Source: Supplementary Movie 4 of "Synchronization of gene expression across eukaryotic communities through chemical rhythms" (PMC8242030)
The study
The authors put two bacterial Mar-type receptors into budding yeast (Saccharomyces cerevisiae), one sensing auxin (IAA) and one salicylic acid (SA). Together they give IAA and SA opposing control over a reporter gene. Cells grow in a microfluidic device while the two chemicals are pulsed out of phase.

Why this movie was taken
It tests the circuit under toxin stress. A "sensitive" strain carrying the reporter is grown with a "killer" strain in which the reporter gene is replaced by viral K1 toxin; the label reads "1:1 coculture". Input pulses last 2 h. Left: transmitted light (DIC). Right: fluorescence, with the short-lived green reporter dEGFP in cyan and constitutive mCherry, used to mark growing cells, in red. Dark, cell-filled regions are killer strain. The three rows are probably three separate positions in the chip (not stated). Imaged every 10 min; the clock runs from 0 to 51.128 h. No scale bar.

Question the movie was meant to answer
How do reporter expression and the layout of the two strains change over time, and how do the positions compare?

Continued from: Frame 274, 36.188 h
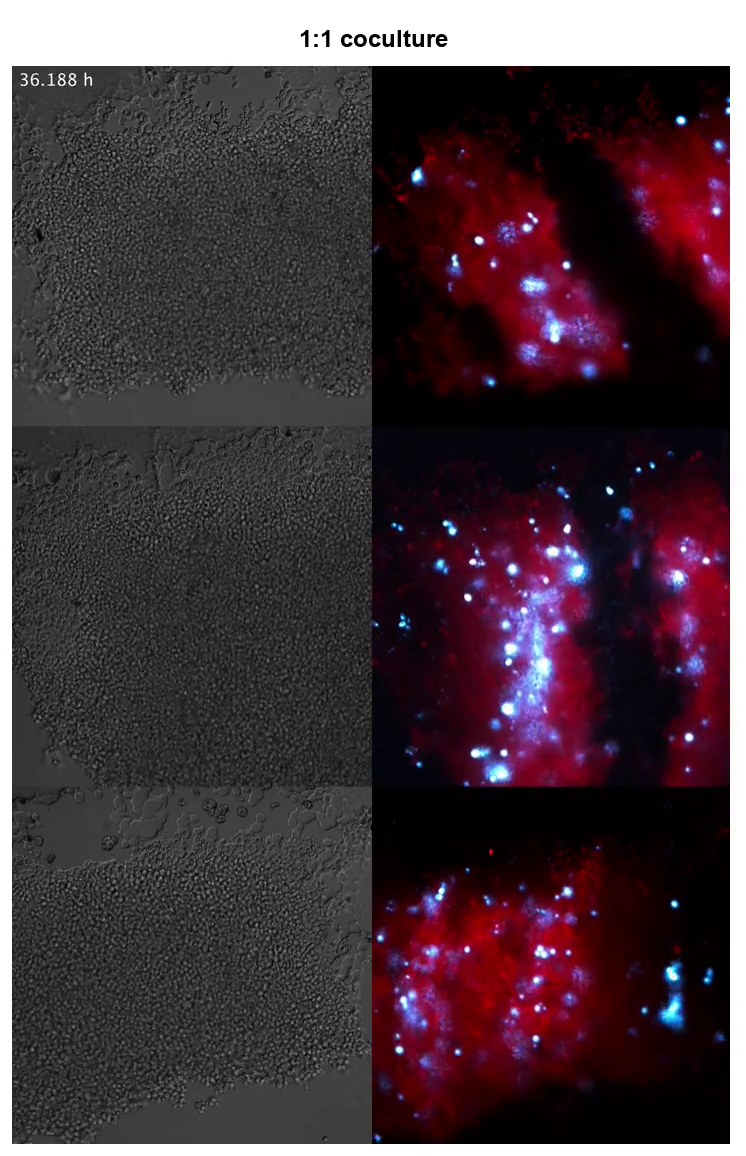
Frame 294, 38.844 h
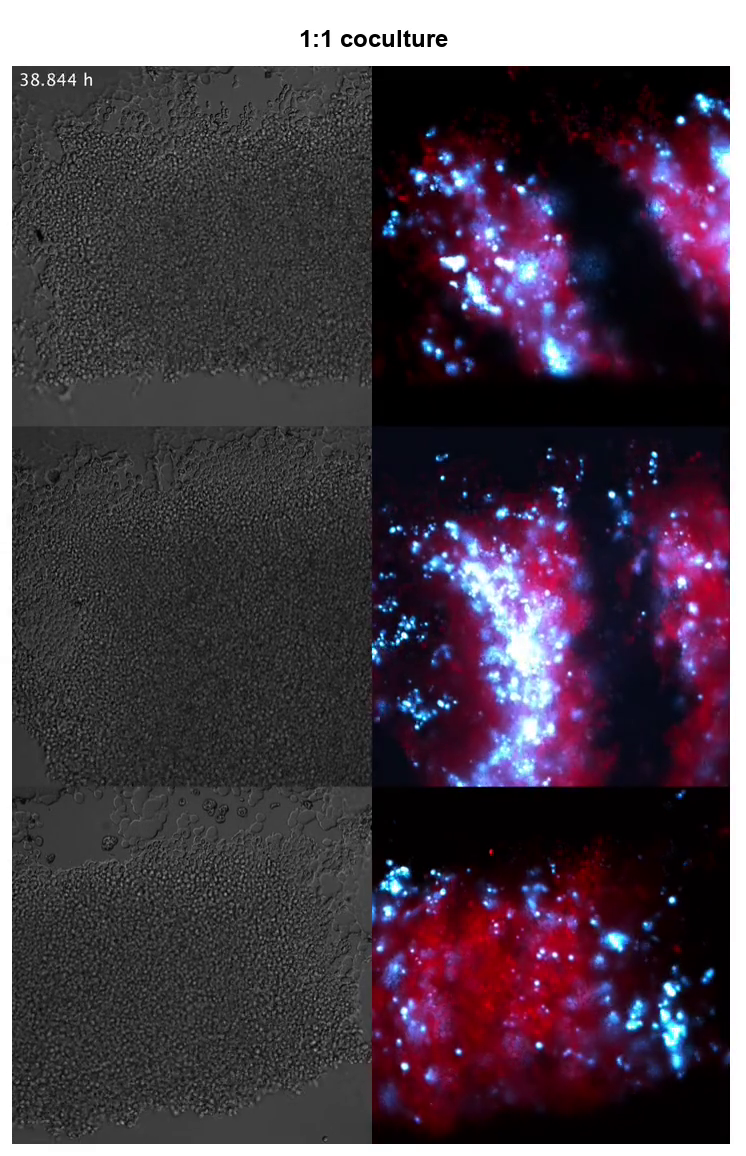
The sensitive cells begin their seventh on phase. dEGFP bottoms out near 36.5 h, recovers by 37.2 h and climbs through 38.8 h in all three colonies. This trough comes roughly 7.8 h after the last, so the cycle has lengthened again, yet the colonies still switch together, which keeps input timing the likeliest cause.

The middle colony is now losing its outflow. Cells in its main domain move toward the front at about a third of their speed near 33 h, and those beside and beyond the wedge almost stop, while the colony fills its last open corner by 38.6 h. Packed cells with no free edge probably jam, perhaps against others outside the view; slower division is also possible. The top colony keeps flowing as before, so this is local.

The response is uneven. The middle colony's streak relights as an arc of individual cells and saturates, while its domain across the wedge gains little. In the bottom colony, rear-margin and far-flank cells switch on strongly, but the mCherry-rich centre lags.

Groups outside the top colony's curved lane and on the middle colony's outer flank also light up despite weak mCherry, so low mCherry alone does not identify killers. The top lane's tracer spot vanishes as the front recedes, consistent with outflow, and a new faint dEGFP patch appears at the lane's margin. K1 killing remains unproven.

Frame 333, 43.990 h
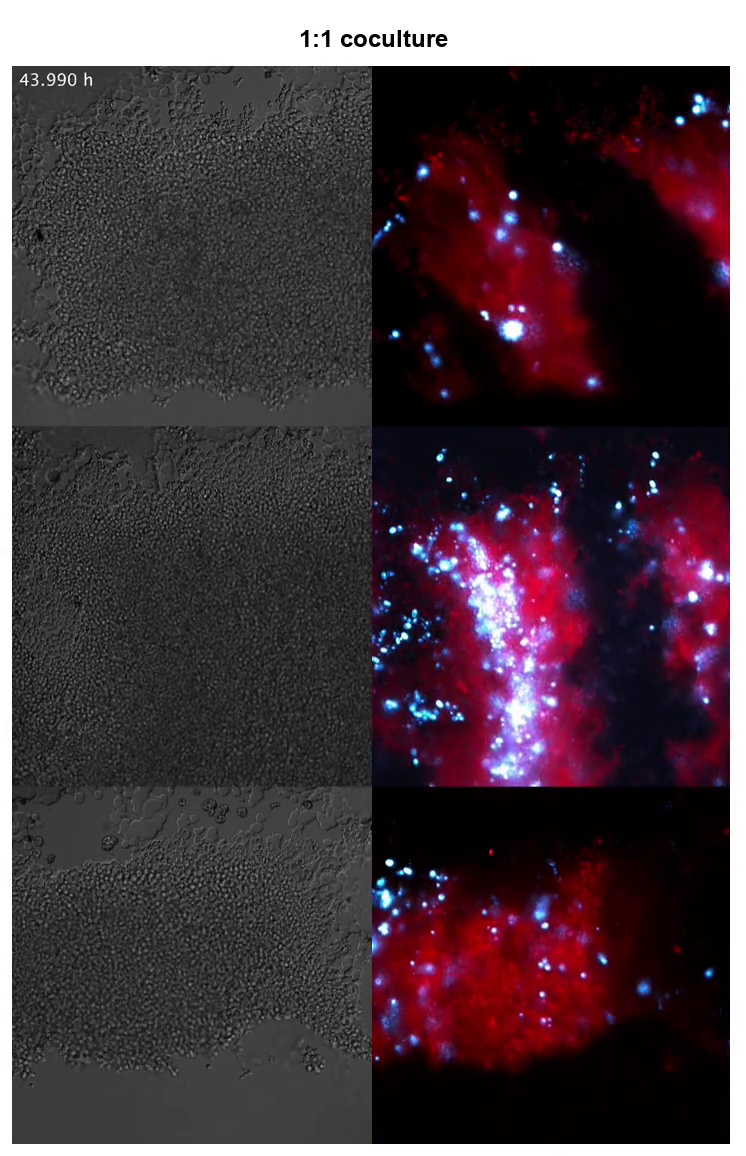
The sensitive cells complete their seventh on phase and move deep into the following off phase. dEGFP peaks near 40.5 h in the top and bottom colonies and 41.0 h in the middle one, then falls, with no rebound by 44 h. The cycle is now about 8.2 h, and its rise lasted about 4 h, against about 2.6 h early on, so longer input phases remain likelier than K1 damage. In the top colony, mCherry persists as dEGFP disappears, so most cells survive with quiet promoters; a few compact bright groups drift slowly. The middle streak fades later and more slowly, and cell movement there keeps dropping, so weaker dilution and slower chemical exchange are plausible.

The bottom colony's mCherry-rich centre gains little dEGFP even at the peak, so its lag was really a weak response. Far-flank cells reach the edge by 40.5 h. Around 42.6 h that colony's broad front breaks away between successive images, taking mCherry-bearing cells and much of the bright flank.

The top lane's dEGFP patch dims as it travels to the front, vanishing by 44 h. Meanwhile that lane, probably killer, widens by about two fifths at mid-height, and the middle wedge by about a quarter. Growth there and washout of sensitive cells could explain this; selective killing remains unseen.

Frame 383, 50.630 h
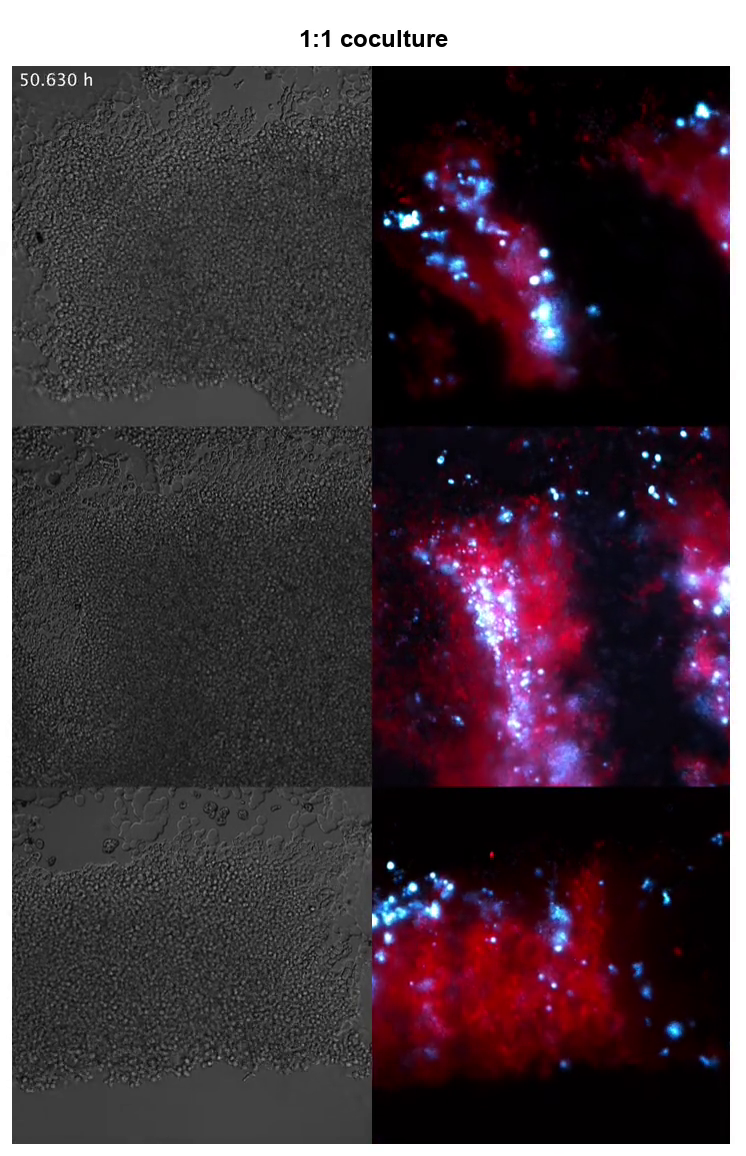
The circuit loses synchrony between sensitive populations. In the top and bottom colonies, dEGFP bottoms out near 45 h, peaks near 48.5 h, about 8 h after the last peak, then falls. The middle colony's main streak reaches its trough only near 48 h and then climbs more than sixfold by 50.6 h, as the others turn off. Its domain across the wedge troughs near 45.7 h and peaks near 49 h, close to the other colonies' phase, so the delay is local to the streak.

The middle colony has meanwhile stalled: packed cells shift no more than a small fraction of their size between images, while the top colony flows as fast as ever. In the streak, dEGFP still falls by nearly two thirds between 46 and 48 h without movement, so degradation alone probably clears much of it, and the later rise shows that these cells are alive. Slow delivery and removal of the inducers in jammed cells probably explains the lag; K1 damage is not needed.

The top colony's sensitive domain narrows, and its mCherry-bearing neighbour across the central lane retreats, so the probable killers gain ground by outgrowth, outflow or both: one bright group reaches the front at 45 h and vanishes, and a bright cell along the lane edge follows by 49.6 h. In the middle colony the wedge's border with the streak stays fixed, while its far border retreats after 48 h. K1 inhibition remains possible but unseen.

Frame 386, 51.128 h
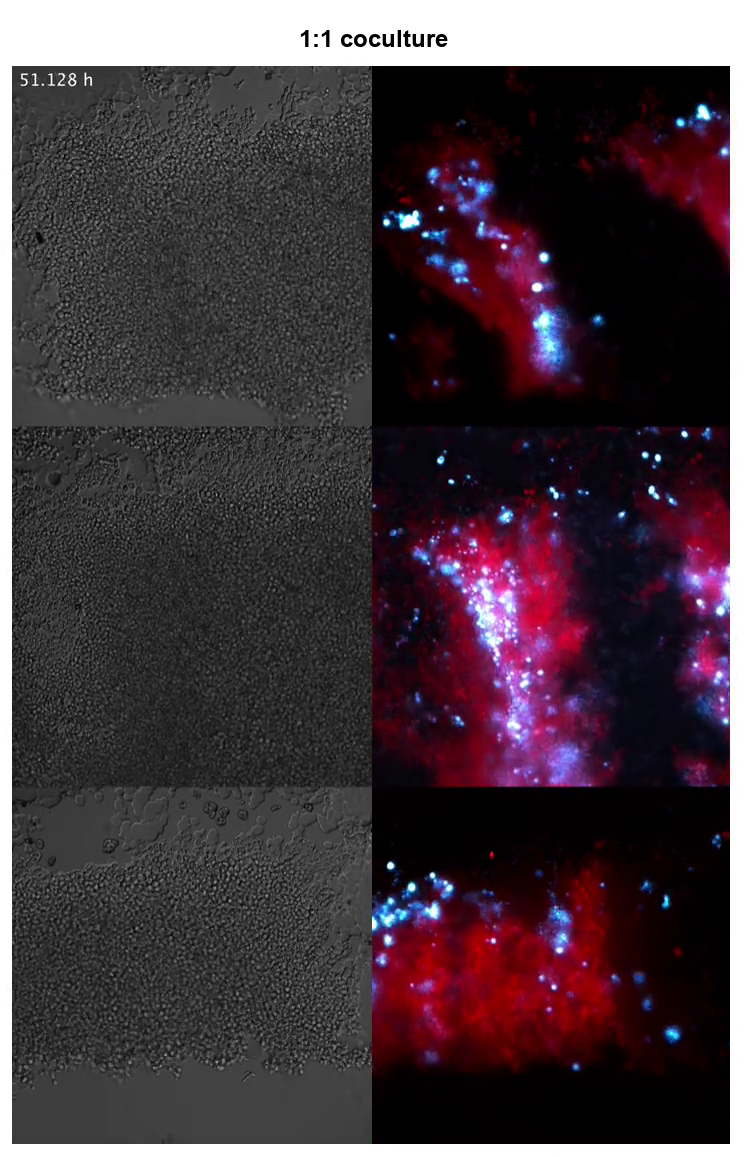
Populations hold opposite phases to the end. Over this half hour dEGFP keeps fading slightly in the top and bottom colonies and in the middle colony's domain across the wedge, while the middle streak, having just relit, levels off at a high plateau. That plateau may be its delayed peak, and it is not saturation of the display across the whole streak. Compact bright groups elsewhere persist, fitting slow dilution or turnover.

Outflow differs as sharply between positions. In the top colony, the dark, cell-filled region pushes its front outward, so the probable killers are still growing, while the bright sensitive group beside it edges forward. In the bottom colony, a dEGFP-positive far-flank group reaches the edge and is gone by 51.1 h. The middle colony stays jammed.

By the end, sensitive cells still carry mCherry at every position. Probable killer territory is broad in the top colony, where dark packed area now exceeds half, and confined to the wedge in the middle one; in the bottom colony only the flank is dark, and that flank has repeatedly held sensitive cells. The circuit thus kept cycling in coculture, but K1 killing was never directly visible, and growth plus washout could explain the killers' gains.

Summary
Sensitive yeast read auxin and salicylic acid through Mar-type receptors that raise and lower one promoter. dEGFP falls after each on phase by turnover and growth dilution, while mCherry persists, so dark phases are mostly quiet promoters rather than deaths. dEGFP began low in the top and bottom colonies but strong in the middle one, and had risen at all three by 2.8 h. Later peaks came near 7.7, 12.7, 18.6, 25.2, 32.3, 40.5 and 48.5 h, so spacing grew from about 5 to 8 h. The colonies stayed in step until the middle colony lagged slightly at 41 h and its main streak fell clearly out of phase after 45 h.

Growth meanwhile pushed cells to the open fronts, where medium flow probably stripped them, sometimes a whole front at once (middle colony at 28.6 h, bottom colony at 42.6 h). The top colony kept flowing, the bottom one slowed, and the middle one slowed from about 36 h and stood still by 46 h. Mixed-looking colonies sorted into domains: lanes dark in both channels but filled with cells, probably killer strain, were sharp in the top colony by 17 h, reached its front by 23.6 h and widened until the end.

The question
The movie answers this partly. Reporter expression clearly keeps cycling beside killers, as the on phase at 23.6 h and the fading phases at 14.3 and 33.9 h show, although responses are uneven within colonies. The layout also clearly changes. In the top colony, packed area dark in mCherry rises from about a tenth at 20 h to over half at 51.1 h. The middle wedge grows more moderately, to about a sixth of the packed area. The bottom colony keeps a large mCherry domain beside a dim flank, with weak dEGFP at its centre late on; that flank has been dim from the start and lights up repeatedly, so it is not clear killer territory. Thus timing is largely shared, but strain gains differ. Whether K1 causes those gains is not shown: no killing is visible, and growth plus washout could suffice.

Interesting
1. The cycle lengthens from about 5 to 8 h, with rises and falls stretching together from about 2.5 to 4 h or more. Companion recordings labelled 4 h and 8 h stimulus hold steady cycles of about 4.5 and 9 h for over 60 h, so the circuit does not drift by itself. The top colony's outflow per image stays constant, which argues against slowing growth or a change in frame interval. Longer input phases are likeliest (moderate confidence). Recording a tracer dye with each inducer, and running sensitive cells alone on the same schedule, would test this.

2. The middle streak falls out of phase just as its colony stops moving. Jammed cells probably exchange inducer slowly (moderate confidence); slowed metabolism or K1 stress are alternatives. Its dEGFP still drops by nearly two thirds between 46 and 48 h without movement, so degradation can clear the reporter with little dilution, and it then relights. A tracer dye imaged across the jam, or reopening the outlet, would test delivery. Compact clusters at rear margins that keep dEGFP through off phases are a separate puzzle; similar cells in recordings apparently without killers make K1 injury unnecessary.

3. Strains sort into lanes along the outflow, and a dEGFP spot drifting down the top lane suggests growth-driven movement. Lineage drift alone can demix genotypes in expanding microbial populations without any selective advantage (PMC10958774), or K1 could bias it (low confidence). When two killer strains met on agar, a cell-free halo opened between them (PMC8730724); no such gap opens here, where only one strain is a killer and flow could wash toxin away. Assays of K1 often use about pH 4.7 and 20 °C (PMC6531845), so toxin potency in the chip is uncertain. Replacing killers with a K1-null strain, or using K1-immune sensitive cells, and comparing boundary movement over many positions would test it.

